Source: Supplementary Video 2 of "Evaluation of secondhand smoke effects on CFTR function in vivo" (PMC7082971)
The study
The authors expose A/J mice to sidestream cigarette smoke or room air for several weeks, with or without the antioxidant N-acetylcysteine (NAC) in the drinking water, and test CFTR ion transport, airway surface liquid layers and mucus transport.

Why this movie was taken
It is the representative video of one of four treatment groups, air control + NAC: wild-type CFTR mice breathing room air and drinking 40 mM NAC. A freshly excised trachea is imaged by micro optical coherence tomography (µOCT), scanning longitudinally along the ventral surface. There is no dye or fluorescent marker; grey level is reflected light. Single panel, no labels. From such images the authors measure airway surface liquid (ASL) depth and periciliary liquid (PCL) depth, and follow naturally occurring mucus particles to obtain the mucociliary transport rate. Frame interval and scale are not given.

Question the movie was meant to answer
What do the airway surface layers look like in an air-exposed, NAC-treated mouse, and does material on the surface move, and how?

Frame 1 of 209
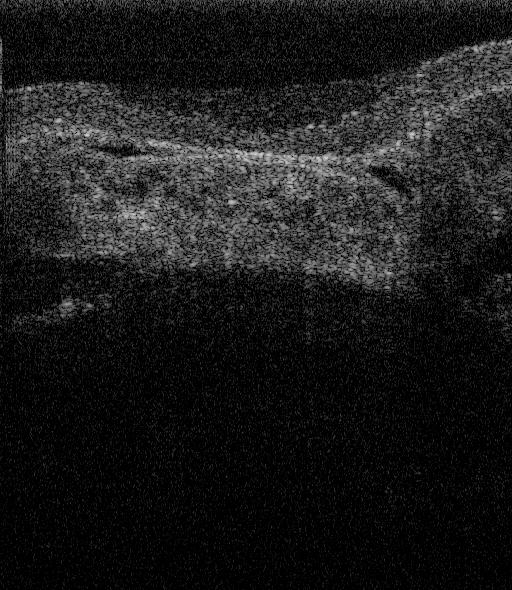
This is the wall of a freshly excised mouse trachea, where ciliated and secretory cells maintain the liquid that clears the airway. CFTR in their apical membranes releases chloride and bicarbonate, water follows, and the balance with sodium absorption sets the airway surface liquid (ASL) depth. Cilia beat in the thin periciliary layer (PCL) and carry the mucus above it toward the larynx. Smoke is known to impair CFTR; this animal breathed room air and drank NAC, so it tests the antioxidant without smoke injury, with liquid depth and particle transport as readouts.

Contrast comes from light scatter. Beneath the dark lumen, the epithelium forms a grey band above a strongly scattering sheet, probably the basement membrane zone and lamina propria. The mucosa dips between two rises, which probably lie over neighbouring cartilage rings, and the dark slits under the sheet may be small vessels or lymphatics. A weakly scattering, grainy layer fills the dip to a nearly level top, as pooled liquid or dilute mucus would. The surface is therefore wet here, but I cannot separate a distinct PCL through the speckle. Bright points along the epithelial surface could be ciliary tips or mucus particles; one frame cannot show whether anything moves.

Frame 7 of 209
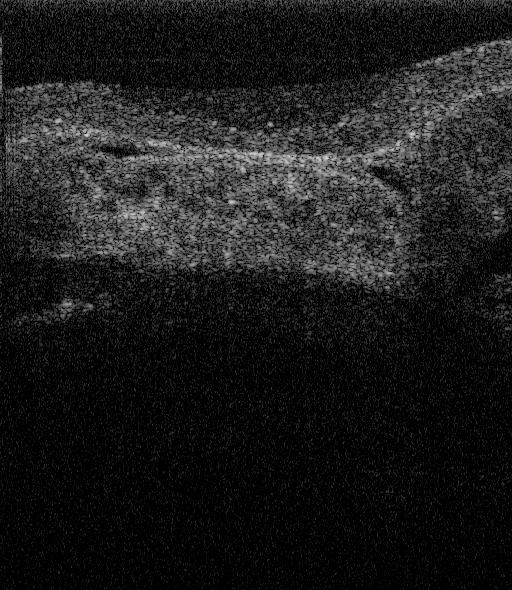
The ciliated cells are beating, and they show it best on the crests of the two rises, where the liquid is too thin to see. On the steeper rise a patch of the surface shines, dims and shines again after about four frames; on the gentler rise another patch cycles slightly faster. The tissue beneath stays put and lacks this rhythm, so movement of the whole trachea cannot explain it. Cilia passing in and out of a strongly scattering phase of each stroke would. Faster beating sampled too sparsely could look the same, and without a frame interval the cycle cannot be turned into a frequency.

In the dip, points on the epithelium flicker from frame to frame with no regular rhythm, so cilia, tethered mucus and speckle cannot be told apart there. The pool keeps its depth and nearly level top. Halfway up it, a few grains may be creeping toward the steeper slope, but the shift is still less than a grain's width.

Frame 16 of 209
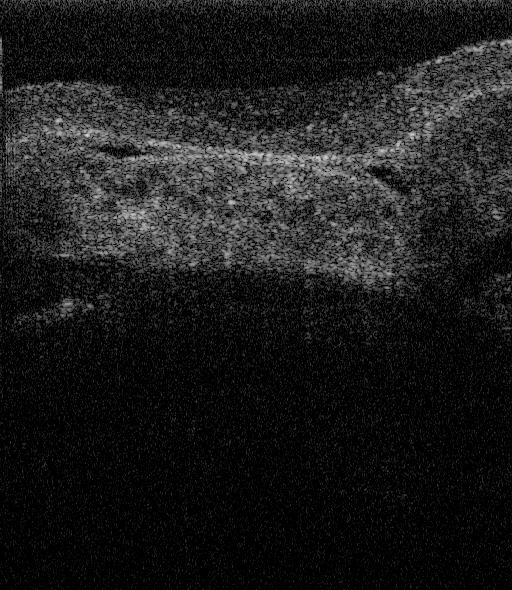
The liquid in the dip is flowing. Several grains about halfway up the pool, over its floor, drift together toward the steeper slope, each by about its own width in nine frames, while the tissue beneath holds still. Suspended mucus flecks carried by a current would share a course in this way, and speckle would not. They ride well above the epithelium, so any pull from cilia must reach them through the liquid between; convection could also move them.

Cilia on the crests of the rises keep their steady rhythm. In the dip, points on the epithelium flicker at fixed places without a clear rhythm, so they say little about beating. One point where the liquid thins out against the steeper slope recurs at the same place, as a fixed ciliary patch or adherent mucus would, so not all material is carried along. The liquid keeps its depth and level top, with no visible net gain or loss.

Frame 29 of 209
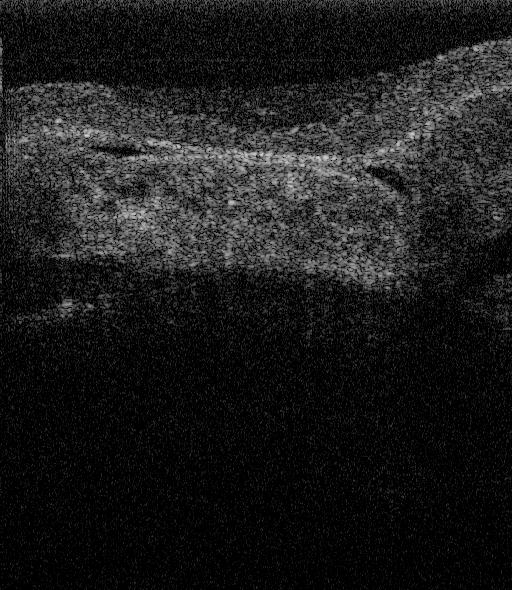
The pool keeps flowing toward the steeper slope at mid-depth. A cluster of grains brightens midway over the floor of the dip and moves on by more than its own width, with fainter grains keeping pace on either side. Such a group, sharing speed and direction, is best read as mucus flecks in a current.

Just above the epithelium the liquid probably moves the other way, toward the gentler rise and more slowly, although the signal there is weak. Opposite flow at two heights suggests a circulation within the pool. Cilia pushing the liquid next to the cells, with a return flow above, would produce it, and so could convection.

Points on the floor and the foot of the steeper slope flicker at fixed places, and the point where the liquid thins against that slope is present almost throughout, as a fixed structure or adherent mucus would be. The liquid keeps its depth, so there is no visible secretion or absorption.

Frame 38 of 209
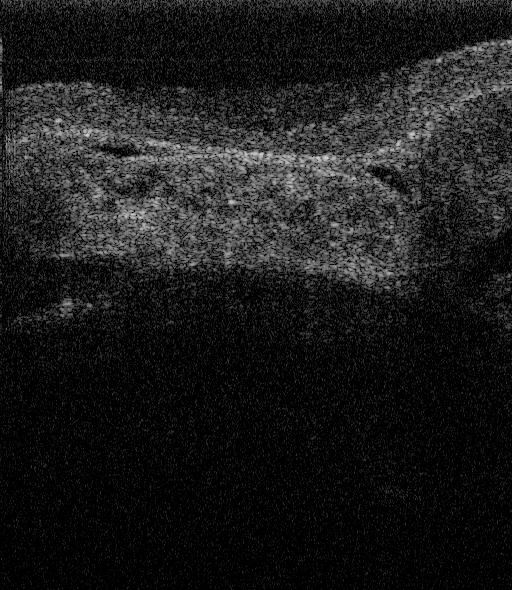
The current at mid-depth continues. The grain cluster seen over the floor of the dip has not gone; it is fainter, and its grains lie farther toward the steeper slope, at the same pace as before and at nearly the same height. The tissue directly beneath it also changes slightly, in a narrow column that moves along under the cluster, as when a scattering fleck passes between the light and the tissue. That shadow is independent evidence that something real is travelling through the liquid.

At the foot of the steeper slope, points brighten into a row, dim and brighten again at the same spots. These are probably fixed cell tops or ciliary tufts, because a scalloped outline lies there whenever the signal is strong. Their flicker has no regular rhythm, unlike that on the crests, so it does not by itself show beating. The liquid keeps its depth.

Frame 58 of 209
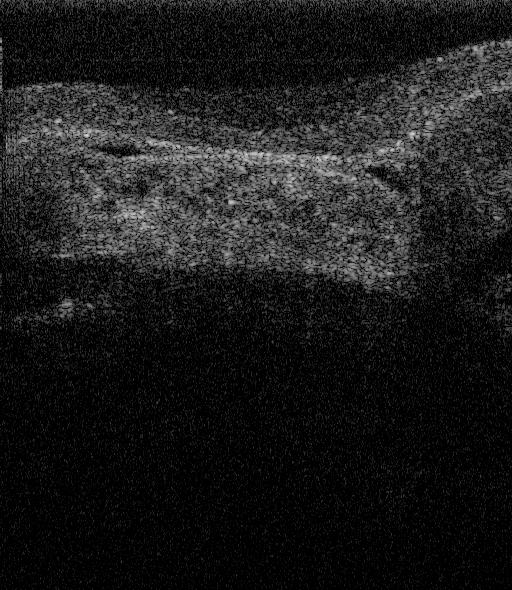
The liquid in the dip moves at different speeds at different heights. A bright grain just under the air-facing surface, near the gentler slope, creeps toward the steeper slope by only about its own width over the interval and is fading now. Over the floor at mid-depth, fainter flecks cover roughly twice that distance or more in the same direction. Flow slowest near the air and faster below is not what a surface dragged by air or evaporation would give; it fits better a return current driven from beneath. A surface film or tethering could also slow the upper grain.

Near the steeper slope a grain creeps the same way and slows as it nears the wall. Mucus is therefore being moved, although it stays within the pool. The crests of the rises keep their beating rhythm, points in the dip flicker in place, and the liquid's depth is unchanged.

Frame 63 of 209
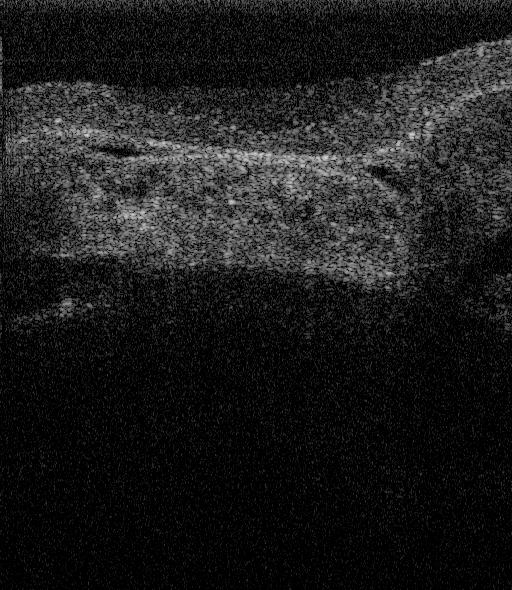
The liquid just above the floor of the dip seems to move against the main current. A small fleck close to the epithelium creeps toward the gentler rise, while faint grains at mid-depth still tend toward the steeper slope. This short interval allows a shift of only a fraction of a grain's width, so the reading rests on its agreement with what went before. Cilia pushing the liquid they touch, with the liquid above returning, would give this pattern; convection remains possible.

Points on the floor and both slopes light up at different moments, but always at the same places and in no order that would amount to a metachronal wave (the phase-shifted beating of neighbouring cilia). Cell tops or ciliary tufts seen through speckle would do this. The deeper tissue does not shift, and the liquid keeps its depth.

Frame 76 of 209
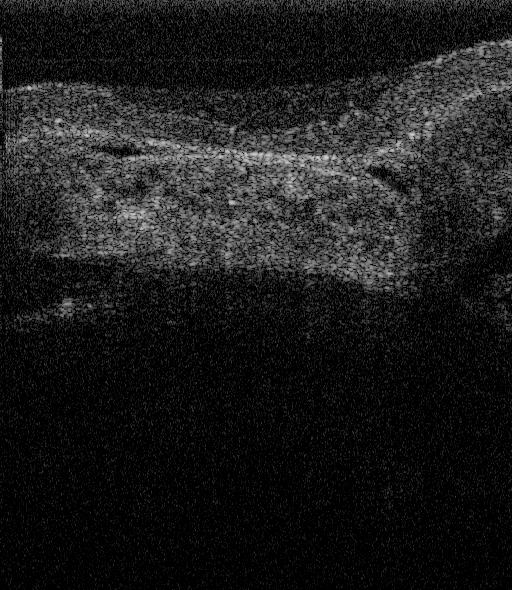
New mucus flecks enter the current. One appears halfway up the pool over the start of the floor, another higher up, and a third near the steeper slope, and all three drift toward that slope at similar speeds, by about their own width or slightly more. Their shared course over such different parts of the pool shows that the liquid itself is flowing, rather than one fleck wandering.

On the epithelium, a spot at the bottom of the gentler slope shines, weakens and shines again in the same position, and a small patch midway up the steeper slope reappears as a cluster standing slightly into the liquid. These are probably fixed features, such as a ciliary tuft, a raised cell top or adherent mucus, seen through speckle. They stay behind while the liquid moves past them. The liquid keeps its level top, and no separate PCL can be resolved.

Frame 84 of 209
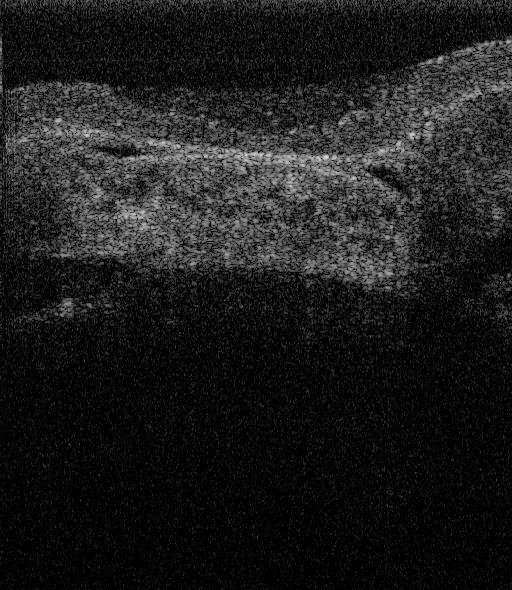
Mucus flecks moving through the pool now pass over the bright point deep in the tissue. That point dims late in the interval, and the dimming is confined to a narrow column that advances toward the steeper slope beneath the flecks. Tissue to either side is unchanged, so the trachea has not shifted; the flecks are scattering or bending the light on its way down. The shadow confirms that the grains are real bodies in the liquid.

The flecks keep to the same direction, each covering about its own width or slightly less. Liquid close to the epithelium again tends the other way.

Partway up the steeper slope, a short arc bulges into the liquid where the raised patch was before. It recurs at one place and does not advance, so it is probably a rounded cell top with its cilia, or adherent mucus. The liquid keeps its depth.

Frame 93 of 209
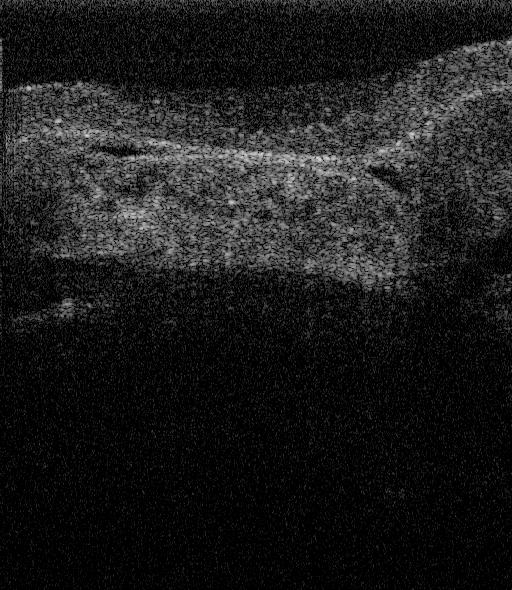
The current in the pool now carries several mucus flecks side by side. Two or three lie over the floor of the dip at slightly different heights, moving toward the steeper slope together. The bright point deep in the tissue dims further as they cross above it and recovers once they have passed, while the surrounding tissue does not change.

Near the foot of the gentler slope, a fleck close to the epithelium moves the opposite way, toward the gentler rise. Two directions at two heights support a circulation within the pool, with a slower layer along the cells and a deeper return flow above. Cilia acting on the layer they touch would explain it, though convection is not excluded.

The arc on the steeper slope fades and returns at one place, as a fixed raised patch seen through speckle would. Points on the floor and at the foot of the slope recur without advancing. The liquid keeps its depth.

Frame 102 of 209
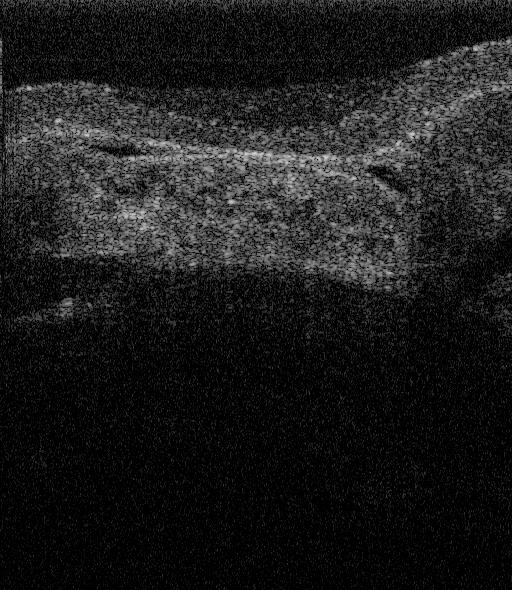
The pool's current is steady. A group of mucus flecks over the floor of the dip advances toward the steeper slope by about one grain's width, keeping its spacing, as bodies carried in the same liquid should. Close to the gentler slope, a fleck beside the epithelium continues toward the gentler rise at a slower pace, so the two-way flow persists.

Above the steeper slope, a grain appears late and seems almost still, while one just beyond it has crept closer to the wall. Slower movement there is expected where the pool becomes shallow and the liquid must turn.

The bright point deep in the tissue is steady, now that no fleck lies above it. Points along the foot of the steeper slope and a pair on the gentler slope flare and fade in place; speckle over fixed cell tops could do this without any beating. The liquid keeps its depth.

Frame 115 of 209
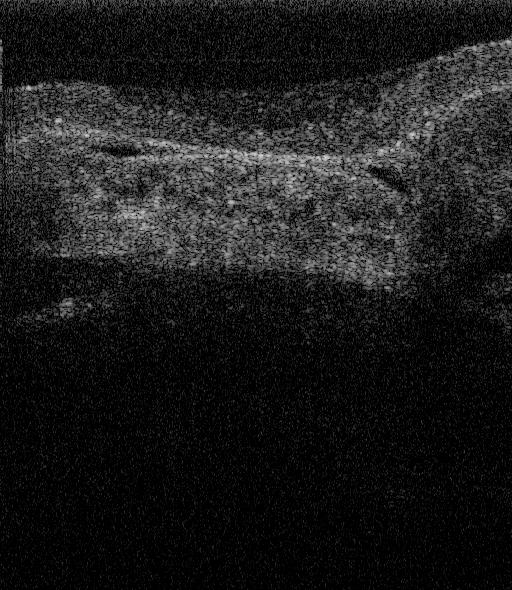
Directed flow in the pool is now plain. Two mucus flecks at mid-depth over the floor travel in parallel toward the steeper slope, each by a little more than its own width, and can be followed almost without a gap. A separate fleck above the foot of that slope moves the same way and rises slightly as the wall rises beneath it, so the current bends up along the slope.

Farther up the steeper slope, a faint shadow on the deeper tissue creeps in the opposite direction, back toward the dip. Something close to the epithelium there is probably moving downslope, as the return half of a circulation would.

The point on the gentler slope and the bulging arc on the steeper one come and go at fixed positions, so they are probably parts of the cell surface or adherent mucus. The liquid keeps its depth and nearly level top.

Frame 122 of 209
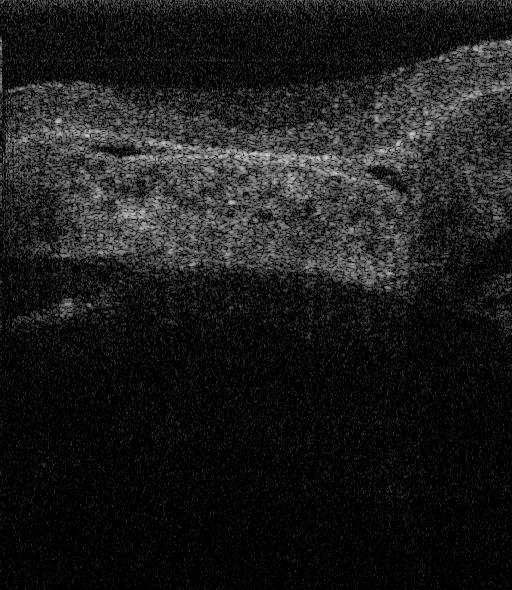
Flow in the pool reaches the foot of the steeper slope. The bright grains above it, which at first look nearly still, move toward the slope by about half a grain's width in this short interval, more slowly than the parallel flecks over the floor, which gain about a whole width. Liquid should slow as the pool becomes shallow and the current turns, so this is better read as a decelerating current than as mucus held by strands.

Near the gentler slope, a fleck low in the pool creeps toward the gentler rise, against the main current, and another nearer the air moves with it. The circulation therefore extends across most of the dip.

Two neighbouring points at the foot of the steeper slope flare and weaken in place, probably fixed ciliary tufts or cell tops. The liquid keeps its depth.

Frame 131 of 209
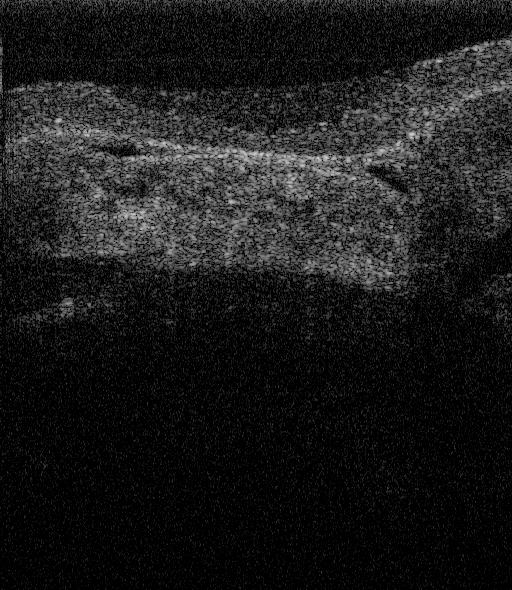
The circulation in the pool is visible at both ends of the dip. Over the floor, the pair of mucus flecks continues toward the steeper slope by about its own width. Beside the gentler slope, a fleck that lay low in the liquid moves toward the gentler rise and also climbs toward the air, so liquid seems to rise there as the layer along the epithelium meets the wall. Another grain higher up near that slope drifts the other way, with the main current. Cilia driving the layer they touch, and the pool returning it above, would link these movements; convection could give a similar loop.

The bright point deep in the tissue keeps its brightness, so the scan plane has held. The arc on the steeper slope shows again at its usual place, probably a lasting raised patch of cells or adherent mucus. Points along the floor flicker in place. The liquid keeps its depth.

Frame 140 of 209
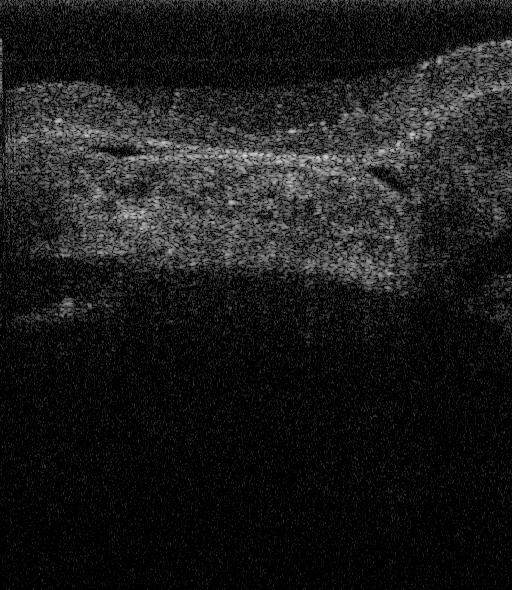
Mucus flecks pass close to the raised patch on the steeper slope, and they account for part of its changing outline. One fleck at mid-depth creeps toward the wall, slowing as it goes. Another, nearer the epithelium, moves back toward the floor of the dip. With both beside the patch they look like a small cluster and then a short spur, although their opposite drift shows that they are separate bodies. The arc itself stays in place and is probably a lasting part of the cell surface or adherent mucus.

Over the floor, the pair of flecks followed earlier is still moving toward the steeper slope, and a new grain brightens behind them only at the end, halfway up the pool. The two-way flow, forward at mid-depth and backward along the cells, therefore continues. The bright point deep in the tissue is steady throughout. The liquid keeps its depth.

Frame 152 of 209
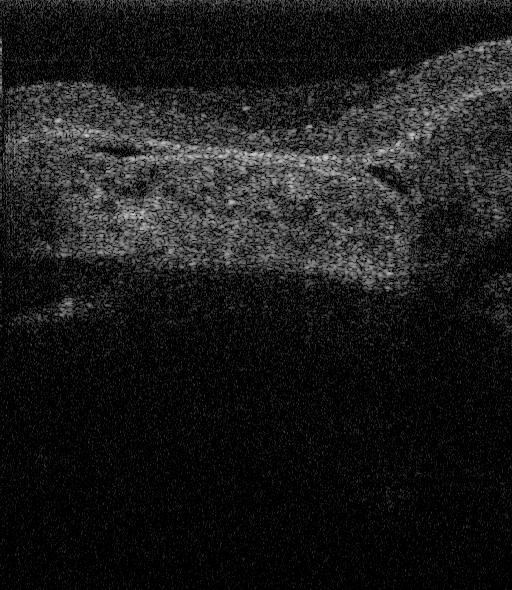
The pool's current now carries its most conspicuous mucus fleck. A bright grain halfway up the liquid over the floor of the dip travels toward the steeper slope at a steady height, by somewhat more than its own width. It keeps pace with the fainter flecks ahead of it, so this brighter body reports the same flow rather than starting a new one. The bright point deep in the tissue holds still.

Beside the gentler slope, the fleck that had been moving toward the gentler rise has stopped advancing and hangs at one place, as it might where a current turns. On the steeper slope the spur is lost at once and a raised cluster shows briefly; passing flecks beside the fixed patch could produce both. Cilia, through the layer they touch, and convection remain the candidate drivers. The liquid keeps its depth, and which way the larynx lies is unknown.

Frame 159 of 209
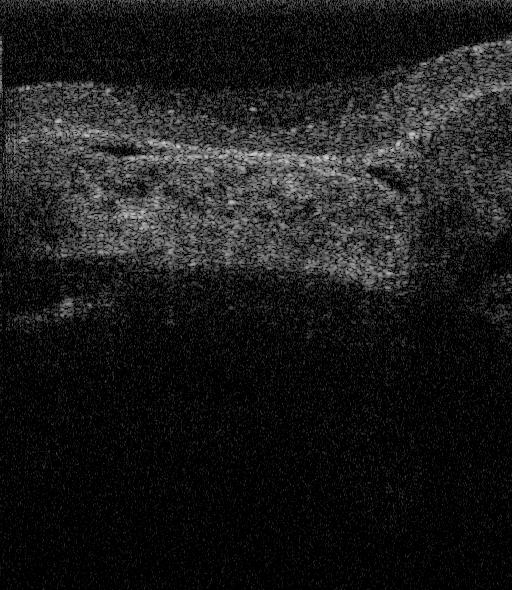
Mucus near the gentler slope seems to turn around in the pool. The fleck that had been carried toward the gentler rise and then stalled is now drifting back toward the steeper slope, higher in the liquid than before. A body reversing course as it rises is what a circulating current would produce, and tethering would explain it less well because its path covers several grain widths.

Over the floor, the bright fleck keeps moving toward the steeper slope by about its own width at nearly constant height. Late in the interval a fleck appears just above the epithelium on the far side of the floor and starts back toward the gentler rise. The bright point deep in the tissue stays put.

A short spur again stands above the raised patch on the steeper slope, probably a fine fixed projection or adherent mucus that speckle reveals from time to time. The liquid's depth is unchanged.

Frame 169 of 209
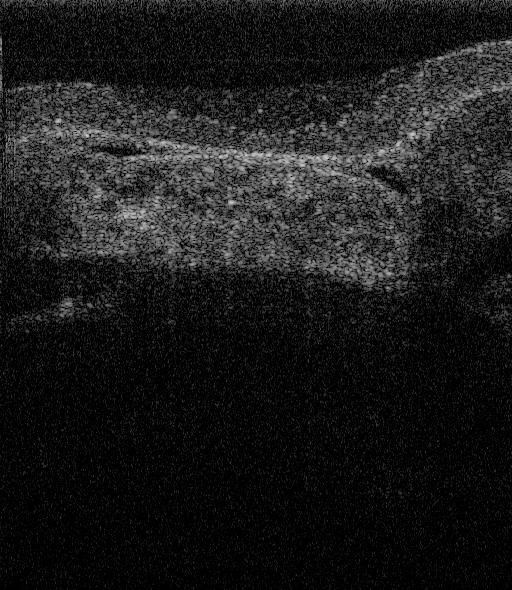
The two-way flow in the pool is shown here by flecks travelling at the same time. At mid-depth the bright fleck advances steadily toward the steeper slope by about its own width, sinking very slightly. Below it a fainter fleck moves the same way more slowly, and a third, nearer the steeper slope, moves the same way while rising along the wall. Just above the epithelium, another fleck travels in the opposite direction, toward the gentler rise.

The order of speeds, backward along the cells, slowly forward just above and fastest at mid-depth, fits a layer driven by cilia with the pool returning above it. Convection could form a loop too, so the driver is inferred. The bright point deep in the tissue is steady.

The spur on the steeper slope is harder to see, and separate points line its lower edge. The liquid keeps its depth.

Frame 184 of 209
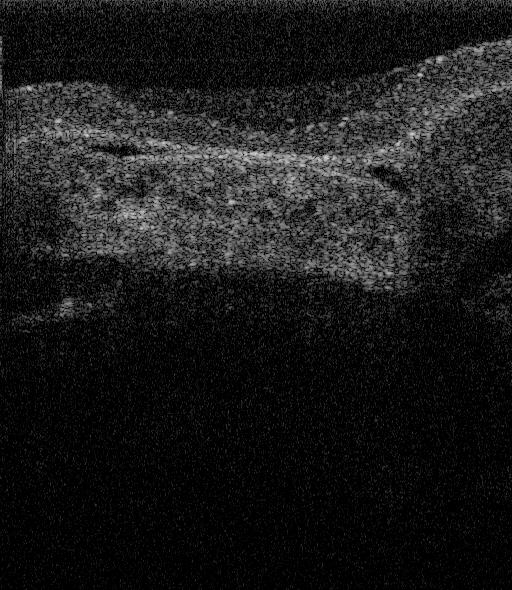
The main current persists while its brightest marker fades. The mucus fleck over the floor moves toward the steeper slope by almost two of its own widths, stays at nearly the same height and is barely visible now, probably because it is leaving the scan plane. Fainter flecks below it and nearer the slope keep moving the same way.

The brighter grain now lying lower and farther along, next to the epithelium, is a different fleck. It has come from the other side, moving toward the gentler rise and slowing almost to a stop. The two bodies have approached each other at different heights, which is direct evidence that the pool circulates instead of moving as one sheet. Near its stopping place the layer along the cells may be lifting into the return flow, or the fleck may have stuck.

Points at the foot of the steeper slope form a row at their usual places. The liquid keeps its depth.

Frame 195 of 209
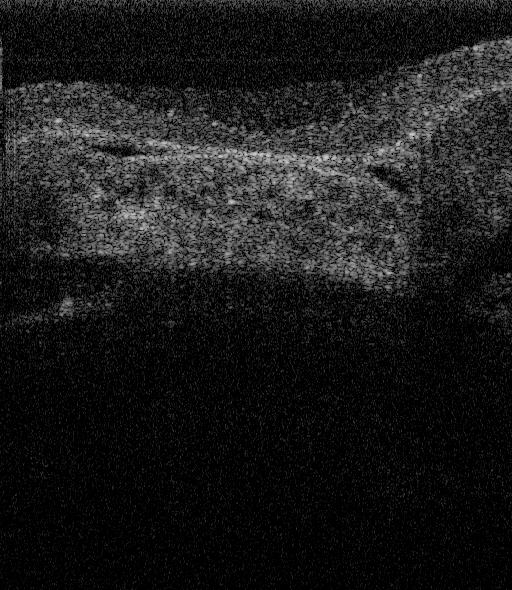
The flow goes on, although its brightest marker has gone. A fainter mucus fleck lower over the floor still creeps toward the steeper slope, and another above the foot of that slope moves the same way while rising along it. Both shift by less than their own width. The grain next to the epithelium lingers almost still for a few frames, then is lost.

Near the air-facing surface, by the gentler slope, a grain hardly moves. As before, the liquid close to the air is slower than the liquid at mid-depth, which argues against evaporation or air dragging the surface along.

Points at the foot of the steeper slope and on the gentler slope flicker at fixed places, and a thin spur stands above the steeper slope where one was seen before. It is probably a fixed projection or an anchored mucus strand. The liquid keeps its depth.

